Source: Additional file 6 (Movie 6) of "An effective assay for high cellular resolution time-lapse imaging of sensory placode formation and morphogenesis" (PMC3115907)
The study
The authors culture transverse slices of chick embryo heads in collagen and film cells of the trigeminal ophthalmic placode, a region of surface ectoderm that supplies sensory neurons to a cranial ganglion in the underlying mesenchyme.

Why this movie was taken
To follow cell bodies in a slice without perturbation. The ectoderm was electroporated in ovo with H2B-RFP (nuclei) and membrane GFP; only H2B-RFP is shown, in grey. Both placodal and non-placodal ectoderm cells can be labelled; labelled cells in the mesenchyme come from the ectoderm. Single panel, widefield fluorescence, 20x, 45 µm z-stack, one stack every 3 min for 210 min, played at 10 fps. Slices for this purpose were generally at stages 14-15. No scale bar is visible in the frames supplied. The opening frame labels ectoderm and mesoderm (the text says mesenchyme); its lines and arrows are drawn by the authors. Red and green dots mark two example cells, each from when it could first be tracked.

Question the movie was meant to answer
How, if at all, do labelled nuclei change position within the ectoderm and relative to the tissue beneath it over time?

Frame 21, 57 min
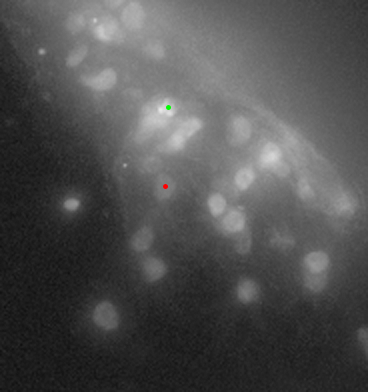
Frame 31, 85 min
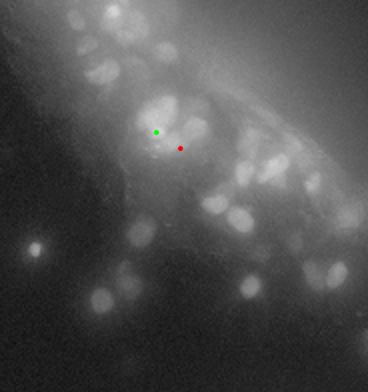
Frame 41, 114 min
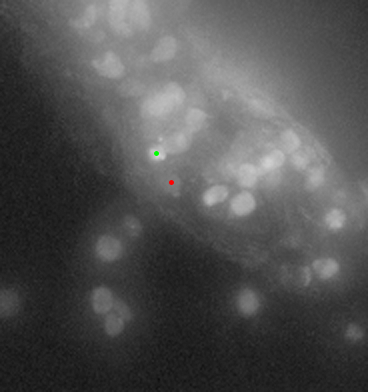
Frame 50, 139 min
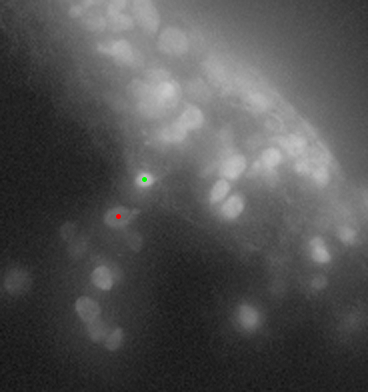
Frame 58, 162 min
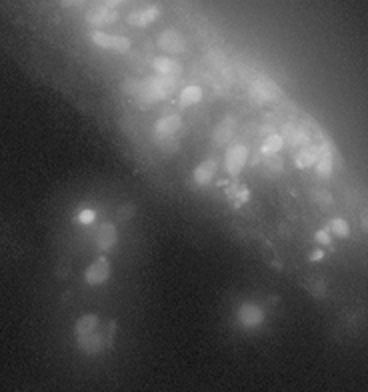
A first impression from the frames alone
A compact nucleus stays whole for over two and a half hours and outpaces its neighbours: possible chromatin cargo inside an unlabelled migrating cell. Seen: the nucleus is small, bright and multi-lobed at 54-57 min, loses its satellite speck, elongates at the basal edge at 142-148 min, and jumps well over one of its own diameters by 153 min. It then rounds up, passes the first tagged nucleus and stays whole to the end. Other nuclei in this sheet break up within tens of minutes once they clump. Known: the companion movie resolves no membrane label around it, and in zebrafish migrating neural crest cells can engulf dead cells. Inference: besides a living cell without membrane label or an expelled corpse, it could be a condensed nucleus carried inside an unlabelled crest or placodal cell. That would explain the missing rim, the sideways path and the speed. Persistence without fragmentation also allows a living cell with unusually dense chromatin.

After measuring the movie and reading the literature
Tracked "ingressing" nucleus may be a dead cell
One of two nuclei marked as example cells leaving the chick head ectoderm is small, dense and lacks the membrane label seen around a neighbouring cell, so it may be a dying cell's nucleus rather than a migrating neuron, but no test of death or of being carried was possible.

Neither death nor carriage could be tested: the movies hold no death reporter, no acidity reporter and no label that would reveal a carrier. What follows concerns one nucleus, of the two the authors dotted, in one slice.

The chick trigeminal placode sends young neurons out of the surface ectoderm through shared exits. The second dotted nucleus is bright and lobed when first marked, lies against larger nuclei until about frame 40, then is a free compact ball that stays whole to frame 71, about 2.6 hours after first marking. Its early identity depends on the authors' dot. At the basal edge it stretches modestly, then covers about three of its own diameters in 9 minutes. Its net movement over frames 52-62 is about 67 px, and none of 32 other tracked spots exceeded 27 px, though one well-tracked neighbour also took a 12 px step. Drift and repeated frames do not explain the burst.

The companion colour movie is the same slice, offset by 16 frames and magnified twofold. The ball has no green rim in 7 of 7 frames profiled, while the one living chain nucleus profiled has a clear green shoulder. The ball has about half that nucleus's area and as much or more red signal. A second compact red-only body moves in the mesenchyme with no sign of green, but it holds less red than the living nucleus and its track may contain a jump. Figure 3A prints it without comment.

The most likely reading, about 0.65, is a condensed nucleus from a dead or dying ectodermal cell. Travel inside an unlabelled cell (0.30) and dragging by the chain (0.35) cannot be separated. A living cell that received only the red plasmid remains a strong rival (0.30): the labels are on separate plasmids, one larger nucleus with little green is seen in Movie 4, and the ball stays whole and swells slightly after exit.

The paper treats the nucleus as an ingressing placodal cell and states that all labelled cells that delaminate are placodal. A word search found no discussion of death. Figure 3 was viewed; Figures 1, 2 and 4 were not. Placodal apoptosis and engulfment of dead cells are known in general (abstracts only). My searches did not find carriage of a whole nucleus through a placodal exit, but they were few.

The practical point is narrow: one of two example tracks may not be a neuron. A caspase reporter, an acidic-compartment dye and a ubiquitous membrane label in new slices would decide it.

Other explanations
1. Corpse free or stuck to the ingressing chain (about 0.35). For: it ends beside green placodal cells and a chain neighbour also steps 12 px. Against: its net movement exceeds all 32 other tracked spots.
2. Living cell with little or no membrane GFP (about 0.30). For: the two labels are on separate plasmids, so red-only cells are expected; 1 larger nucleus with little green is seen in S4; it stays whole, stretches at the exit and swells slightly after it. Against: half the area of the 1 living nucleus measured, with as much or more red, and an early lobed form.
3. Metaphase or new daughter nucleus: under 0.05; it stays compact for over 2 h.
4. Drift, focus or frame splicing as the cause of the burst: under 0.03; the ectoderm does not make the step and no frames there repeat. Focus loss does explain the fading at frames 72-75.
5. Tracking swap at frames 22-39: about 0.2, affecting the early part only.

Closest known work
Nearest opened: PMC3115907, the source. Same nucleus, tracked as an ingressing placodal cell; what is left as new is only that it is compact and has no visible membrane label.
PMC6031350 (opened for a targeted word search, which returned only references): its abstract says apoptosis remodels the posterior placodal area in mouse; other placodes, no live tracking of corpses described there.
Not opened, openings only: PMC13522565 (zebrafish epithelia engulf apoptotic cells), PMC3312890 (astrocytes engulf whole dead cells in culture), PMC5520696 (apoptotic extrusion in the Drosophila ovary).
A zebrafish report of neural crest cells engulfing dead cells is recalled only; checks did not return it. Novelty of carriage is therefore not established.

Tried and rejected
- Duplicate or spliced frames: only frames 1-4 are identical.
- Drift as the cause of the burst: rejected.
- Red signal leaking into green: green stays flat under the bright second body.
- Clipping: peak below 255.
- Carrier outline in the green movie: none attributable to one; this cannot exclude an unlabelled carrier, nor a green process pulling it.
- Conversion to µm: rejected.
- "Moves faster than every neighbour at every step": rejected; narrowed to net movement over frames 52-62.

